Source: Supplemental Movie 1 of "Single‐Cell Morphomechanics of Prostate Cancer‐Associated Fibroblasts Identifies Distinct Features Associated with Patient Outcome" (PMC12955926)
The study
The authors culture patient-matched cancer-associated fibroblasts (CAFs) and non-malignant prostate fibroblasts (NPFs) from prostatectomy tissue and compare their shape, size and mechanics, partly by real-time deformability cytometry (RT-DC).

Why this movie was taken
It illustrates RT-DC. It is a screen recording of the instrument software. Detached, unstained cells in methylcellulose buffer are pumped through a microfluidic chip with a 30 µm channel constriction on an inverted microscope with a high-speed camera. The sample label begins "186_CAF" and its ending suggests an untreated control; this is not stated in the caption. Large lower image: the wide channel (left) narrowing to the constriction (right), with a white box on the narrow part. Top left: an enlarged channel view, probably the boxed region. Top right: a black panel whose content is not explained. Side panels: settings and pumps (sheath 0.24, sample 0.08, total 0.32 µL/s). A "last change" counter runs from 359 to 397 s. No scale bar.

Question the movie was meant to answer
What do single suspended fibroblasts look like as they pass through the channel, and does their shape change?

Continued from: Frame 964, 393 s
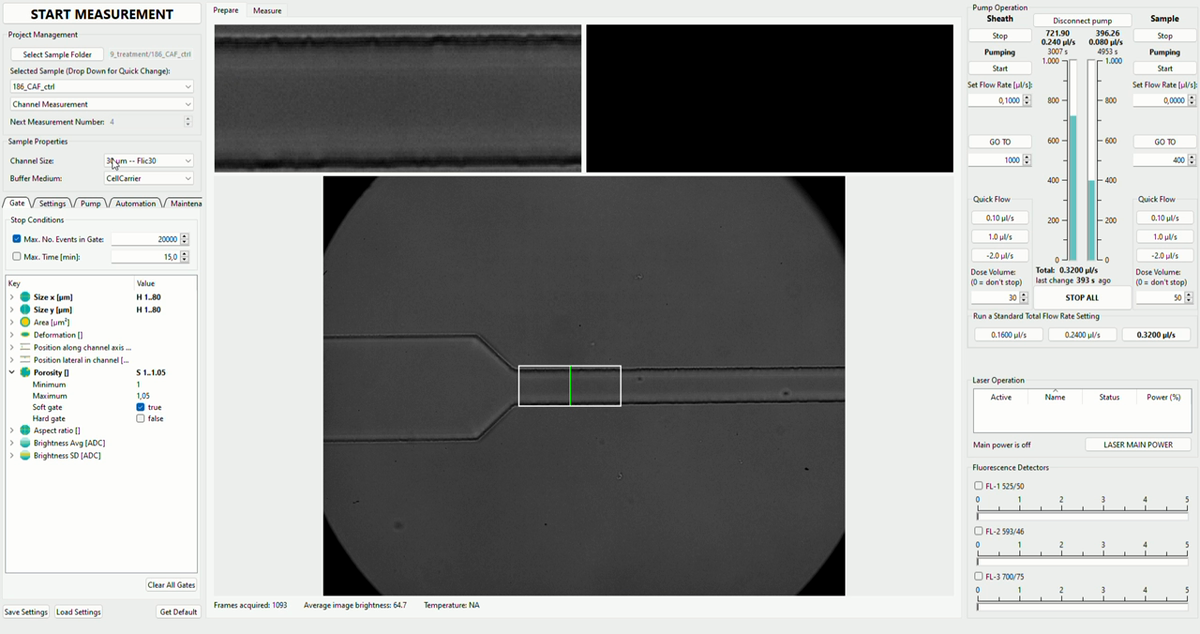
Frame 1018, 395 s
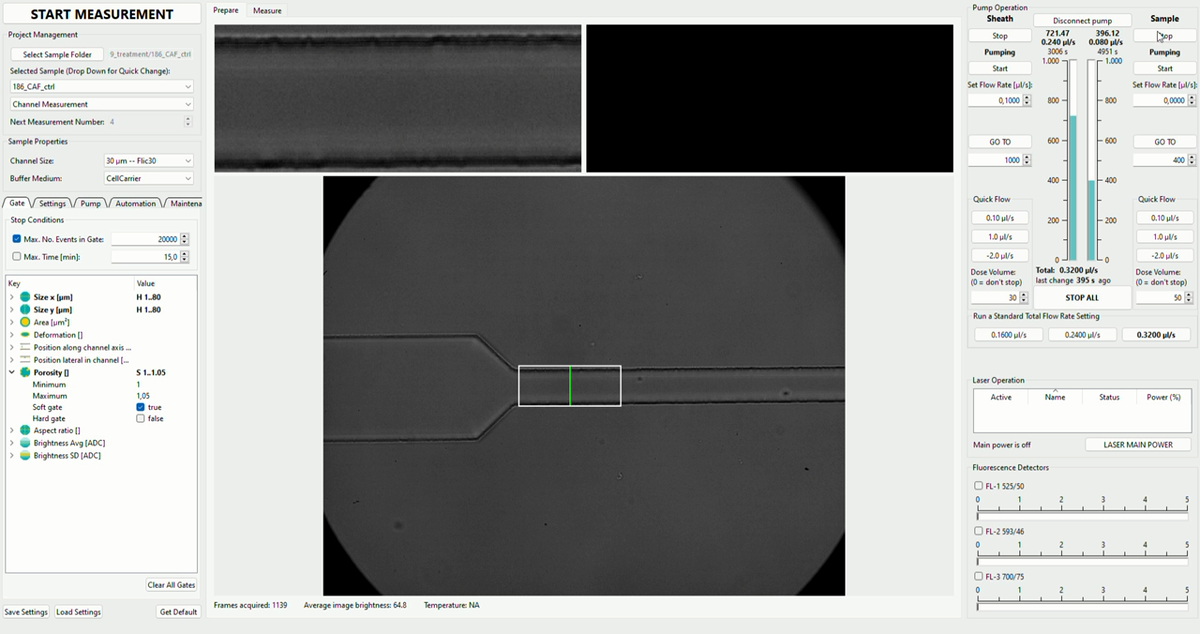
Fibroblasts passed through both singly and joined in chains in these two seconds. A large single cell near 394 s measured about 23 by 17 µm by the nominal channel width, about 140 µm past the inlet, with buffer on both sides. Its length-to-width ratio, about 1.3, is below the roughly 1.6 of the smaller 384 s cell at a similar distance. At equal stiffness the larger cell should deform more, so its cortex and interior may be stiffer; different starting shapes remain possible. Its rear was somewhat narrowed, and its dense, grainy interior and closed outline suggest an intact cell. Another cell far along was about 20 by 14 µm, and one at the inlet was also moderately elongated, while most cells upstream stayed rounded.

Near 395 s four cells in contact went through the constriction as a chain about 65 µm long, two larger cells behind and two smaller ones side by side in front. They stayed in contact after passing the accelerating flow, so their attachment, through adhesion molecules or remaining matrix, is probably stronger than the pull there. Contact with neighbours shapes these cells, so they cannot be compared with single ones. The channel then cleared without lodging.

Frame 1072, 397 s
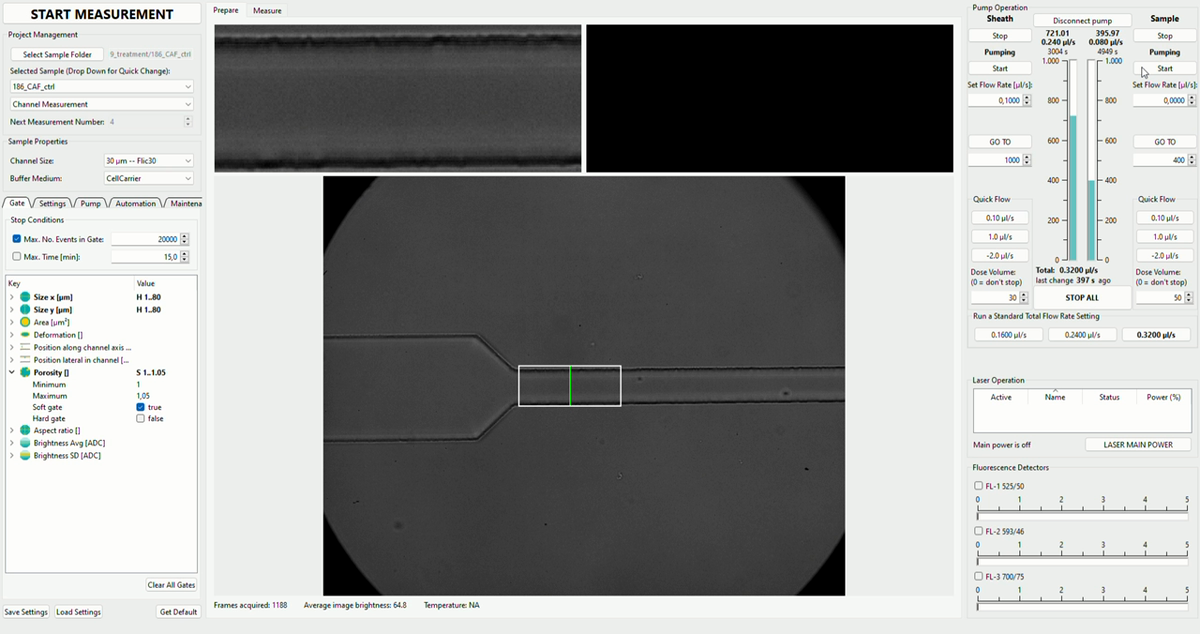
A very large cell cluster reached the wide channel near 396 s, the biggest body of the recording. Its central mass was about 44 by 33 µm by the nominal channel width, with a long cell alongside and several smaller, partly pale cells attached at its front. The whole was about 60 µm across, twice the constriction. It may be a giant or polynucleated fibroblast with neighbours stuck to it, or a fused clump; there is no nuclear label to decide. Its passage was not seen, but the channel was clear at the next look and later cells flowed through, so it did not leave a lasting blockage.

Single cells behaved as before. One about 30 µm past the inlet was about 17 by 14 µm, and one about 195 µm in was about 16 by 12 µm, both moderately stretched with buffer on both sides. Two cells in contact passed about 110 µm in, the rear one about 22 by 13 µm. Upstream cells were mostly round.

Across the recording, suspended fibroblasts were usually round upstream and elongated inside the constriction. That supports rapid, probably passive deformation by flow, with large cell-to-cell variation. No single cell was followed through the inlet, and nothing here compares CAFs with NPFs.

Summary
Detached fibroblasts, labelled as CAF control, lose their adhesions and stress fibres, so their shape probably depends mainly on a tensioned actomyosin cortex, backed by cytoplasm and nucleus. Sheath flow held them near the midline, and viscous buffer loaded single cells without visible wall contact. Passage takes about a millisecond, probably too fast for active remodelling, so shape change should be largely passive.

Cells arrived throughout: about a third of the display images examined held at least one body, although the display shows only a small share of passages. A recording of this sample begun about a minute earlier logged nearly 300 events per second. Upstream, single cells stayed nearly round; inside the constriction most were stretched, from 360 s to the end, although a few stayed nearly round (368, 377 s). Very large cells passed at 363, 385 and 392 s. The suspension was not purely single cells: aggregates or chains crossed the constriction at 370, 374, 383, 384, 392 and 395 s, a cluster about 60 µm wide reached the wide channel at 396 s, and ragged or pale bodies were common. Nothing lodged before 397 s.

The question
The movie answers it well for the population, less so for any one cell. Single suspended fibroblasts are mostly grainy, rounded and about 13–22 µm across. Their typical length-to-width ratio is about 1.1 in the wide channel (99 cells), 1.2 at the taper (25), 1.4 in the first 150 µm of the constriction (48) and 1.5 beyond that (37). Stretched cells and round upstream cells share the same instant at 366, 376, 384 and 385 s, so pump fluctuations cannot explain it, and the few nearly round cells inside argue against motion blur. No cell was followed from round to stretched. Stiffness was not measured, and CAFs were not compared with NPFs.

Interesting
1. Elongation did not fade along the channel but rose modestly with distance. In HL60 cells followed individually, deformation peaks at the inlet, falls, then rises toward a bullet shape (PMC6346011). Sustained shear probably maintains the stretch here. Individual fibroblasts still ranged from about 1.1 to 2; differences in cortical tension, nucleus or starting shape could explain this. Tracking each cell through the inlet, with and without blebbistatin or latrunculin, would separate them.

2. Most cells had a blunt front and a narrower rear, the reverse of the usual bullet, and the earlier recording of this sample shows the same. Many were already like this in the wide channel, so inlet stretching is not the only cause. Tails kept after detachment, seen clearly at 361, 376 and 387 s, could contribute. I am fairly sure of the shape, unsure of the cause. Membrane and actin labels at several flow rates could test it.

3. Clumps are frequent and some cells are very large (about 28 by 19 µm at 385 s, 35 by 22 µm at 392 s). Chains stayed joined inside the constriction, so adhesion or matrix probably resists the flow. The large cells may be polyploid, in late cell cycle or senescent; this is a guess. DNA content, senescence and cadherin or fibronectin markers in fluorescence RT-DC would test it.

